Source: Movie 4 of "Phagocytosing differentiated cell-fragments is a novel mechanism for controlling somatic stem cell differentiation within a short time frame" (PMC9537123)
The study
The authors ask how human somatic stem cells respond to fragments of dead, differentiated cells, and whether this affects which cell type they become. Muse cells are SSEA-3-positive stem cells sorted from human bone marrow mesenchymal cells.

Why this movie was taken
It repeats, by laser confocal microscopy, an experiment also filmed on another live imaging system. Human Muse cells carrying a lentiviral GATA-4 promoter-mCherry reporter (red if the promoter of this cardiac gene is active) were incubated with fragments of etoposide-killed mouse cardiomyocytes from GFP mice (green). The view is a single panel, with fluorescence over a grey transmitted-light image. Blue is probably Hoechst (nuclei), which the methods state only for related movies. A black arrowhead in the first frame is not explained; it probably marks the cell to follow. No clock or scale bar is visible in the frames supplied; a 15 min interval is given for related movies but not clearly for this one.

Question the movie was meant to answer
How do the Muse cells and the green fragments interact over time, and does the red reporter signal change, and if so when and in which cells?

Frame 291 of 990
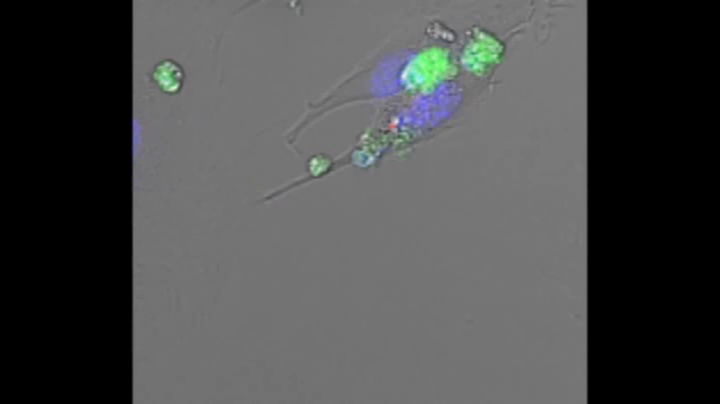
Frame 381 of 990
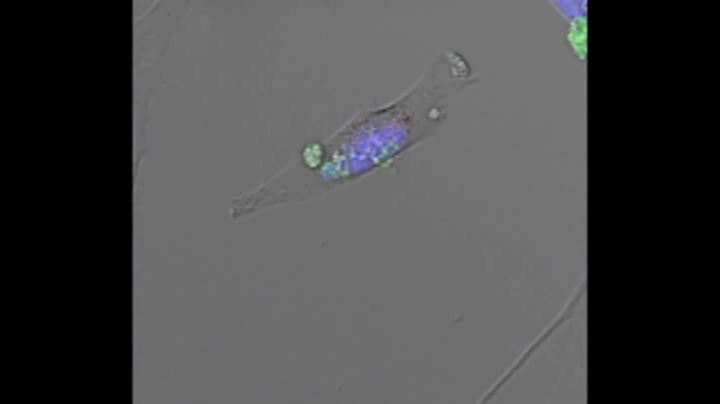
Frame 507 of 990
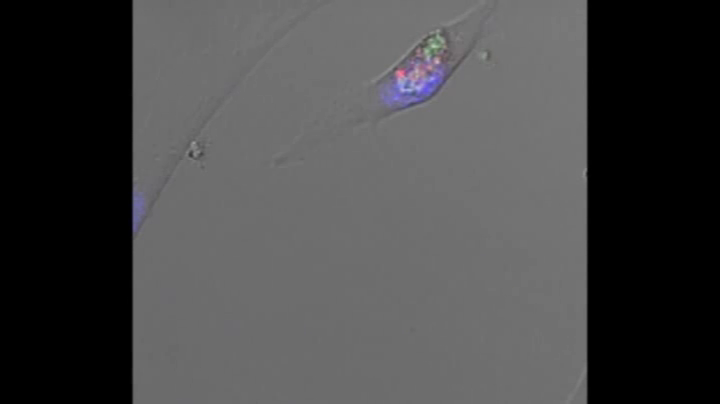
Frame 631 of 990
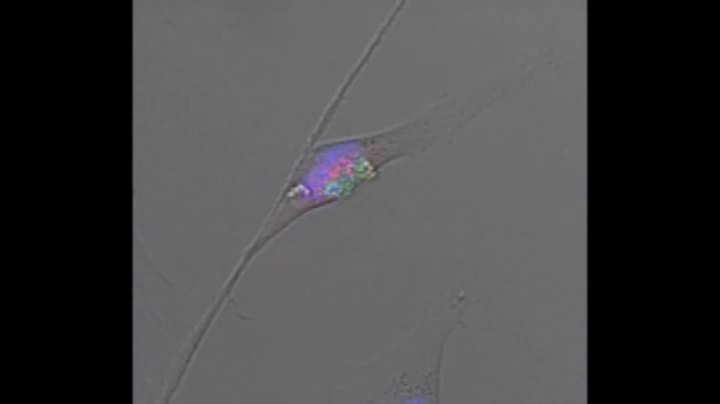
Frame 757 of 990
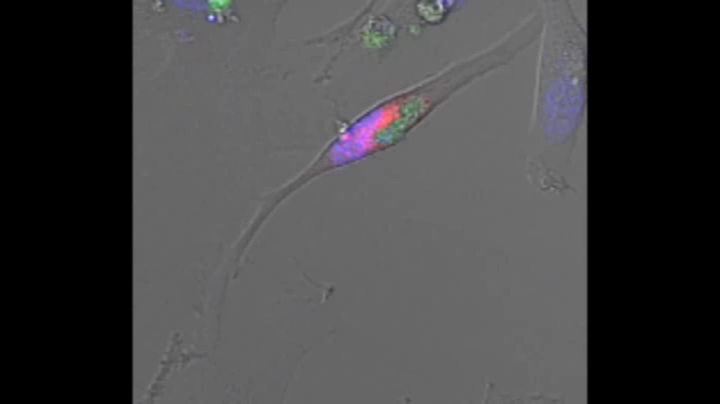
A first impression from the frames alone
Reporter-channel specks arise in a dark granular zone that a dense mCherry-channel band later occupies. After debris collects, many dark granules are visible in transmitted light beside the nucleus (about 339-479). The faint mCherry-channel dots lie in this zone. A dense band later occupies a similar place between nucleus and debris, and the dark granules are then hard to see. Untargeted mCherry should be diffuse from the start. Lysosomal accumulation is known for mCherry, and digested debris can autofluoresce. Inference: the earliest signal may report a lysosomal response to the meal, with promoter-driven soluble mCherry added later, so the apparent onset could mix two processes.

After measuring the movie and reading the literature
Red specks precede the spreading red reporter signal
In the one stem cell that could be followed after it ate dead heart-cell fragments, small red specks appeared at least about 7 hours before red clearly filled its nucleus, but the movie cannot show what the specks are.

What the specks are cannot be tested here: the movies have no reporter-free fed cell, no promoterless mCherry and no lysosome marker. What can be tested is their timing, in one followed cell.

In this human Muse cell, which gathers green fragments of dead mouse cardiomyocytes, red specks are real and begin earlier than the first reader wrote. The file holds 195 true images, and frames match the hours on Fig. 3B if each is 15 minutes (inferred). A pink round body is visible at about 10.6-11.3 h, disappears, and specks recur from 13.8 h. Three cells overlap then, so ownership is less certain.

Later the nucleus itself turns red. By the lower quartile of nuclear pixels this begins at about 27.6 h, dips near 30 h, then climbs; by the median it is already above all other nuclei from about 20.5 h, and briefly raised earlier while specks lay close by. So specks lead clear nuclear filling by about 7 to 17 h, depending on the measure. The late phase fits soluble reporter, which enters nuclei (established knowledge), and the paper's 24-36 h lag.

The proposed link to dark granules fails. Red looked darker than general cytoplasm, but the same pattern moved a few pixels and re-encoded scored almost equally from 341 to 560, and at 287-340 red lay on brighter texture. Red painted on dark granules scored much higher, so the test works. Granules did not become appreciably rarer later.

Lysosome-held mCherry is the leading guess: it survives there, and plain mCherry forms puncta overlapping LC3 and LysoTracker. Fig. 3D is punctate. Autofluorescent debris is a strong rival: one red-and-blue granule near other cells never leads to diffuse red, the first speck has a similar hue, and red lies near debris at 411-560. Against it, the mCherry channel of Fig. 3E is black in cells with such debris, if settings match. One slowly rising signal is also possible. Neither other movie opened repeats the order; Movie 5 stays clumpy throughout.

The paper reports one onset. Fig. 3B shows the faint dots without comment. The supplement was searched by keyword only.

Verdict: specks before clear nuclear red, in 1 of 1 cell; dark granules as carriers not supported; lysosomal cause untested. It is a modest caution about timing reporter onset, and a new case of known mCherry or debris behaviour.

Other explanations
1. Autofluorescence of digesting debris or lipofuscin-like material, about 30%. For: 1 moving red-and-blue granule (R-G up to 74) near other cells at 747-867 without diffuse red; the first speck (227-241) has a similar red/blue ratio; red lies nearer debris at 411-560; lysosomal autofluorescence occurs with red excitation in microglia, though not blue (PMC10002639). Against: specks from 291 are much redder than blue; the mCherry channel in Fig. 3E is black in reporter cells with GFP-cardiomyocyte debris at 40 h, if display settings match.

2. One process only: weak soluble mCherry near threshold, squeezed between debris and broken up by compression, about 25%. For: nuclear median already raised at 427-557; same juxtanuclear area. Against: isolated specks reach R-G 102 while the nuclear lower quartile is about zero at 341-480.

3. Golgi-retained reporter, under 5%. For: the NEUROD1 construct took CFP from pECFP-Golgi. Against: different construct; late red fills the nucleus.

4. Bleed-through or compression as the whole cause, under 2%; compression does explain much of the apparent dark-granule match.

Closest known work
Nearest opened: PMC13399571 (passages): untargeted mCherry puncta overlap LC3 and LysoTracker in HeLa/HepG2; same reporter behaviour, but constitutive and no debris meal.
PMC9537123 (source, opened in part): same cell and movie; reports one onset. Left as new: only the timing of specks against nuclear filling in this one cell.
PMC3931630 (passages): mRFP/mCherry persist in lysosomes and mCherry is released from lysosomal fusions; no fed stem cell, no promoter reporter.
PMC9278655 (passages): mCherry aggregates in neurons, citing lysosomal accumulation; no debris.
PMC10002639 (passages): lysosomal autofluorescence confounds engulfment measurements in microglia; tissue, no reporter.
PMC11983611 (search hit only, not opened): Muse review.
The limited search found no paper separating two phases in a Muse-cell lineage reporter.

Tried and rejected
First nucleus tracking failed from a wrong seed, redone with 99% of images linked; it may jump to a neighbour near frame 771. Dark-granule overlap looked positive but failed at 287-560 against a shifted, re-encoded null with positive control. Speck counting dropped: bright debris gives false counts. A fixed 14-17 h lead was dropped because the nuclear median rises earlier than the lower quartile. Golgi tag not supported by Methods. Movie 3 too coarse.

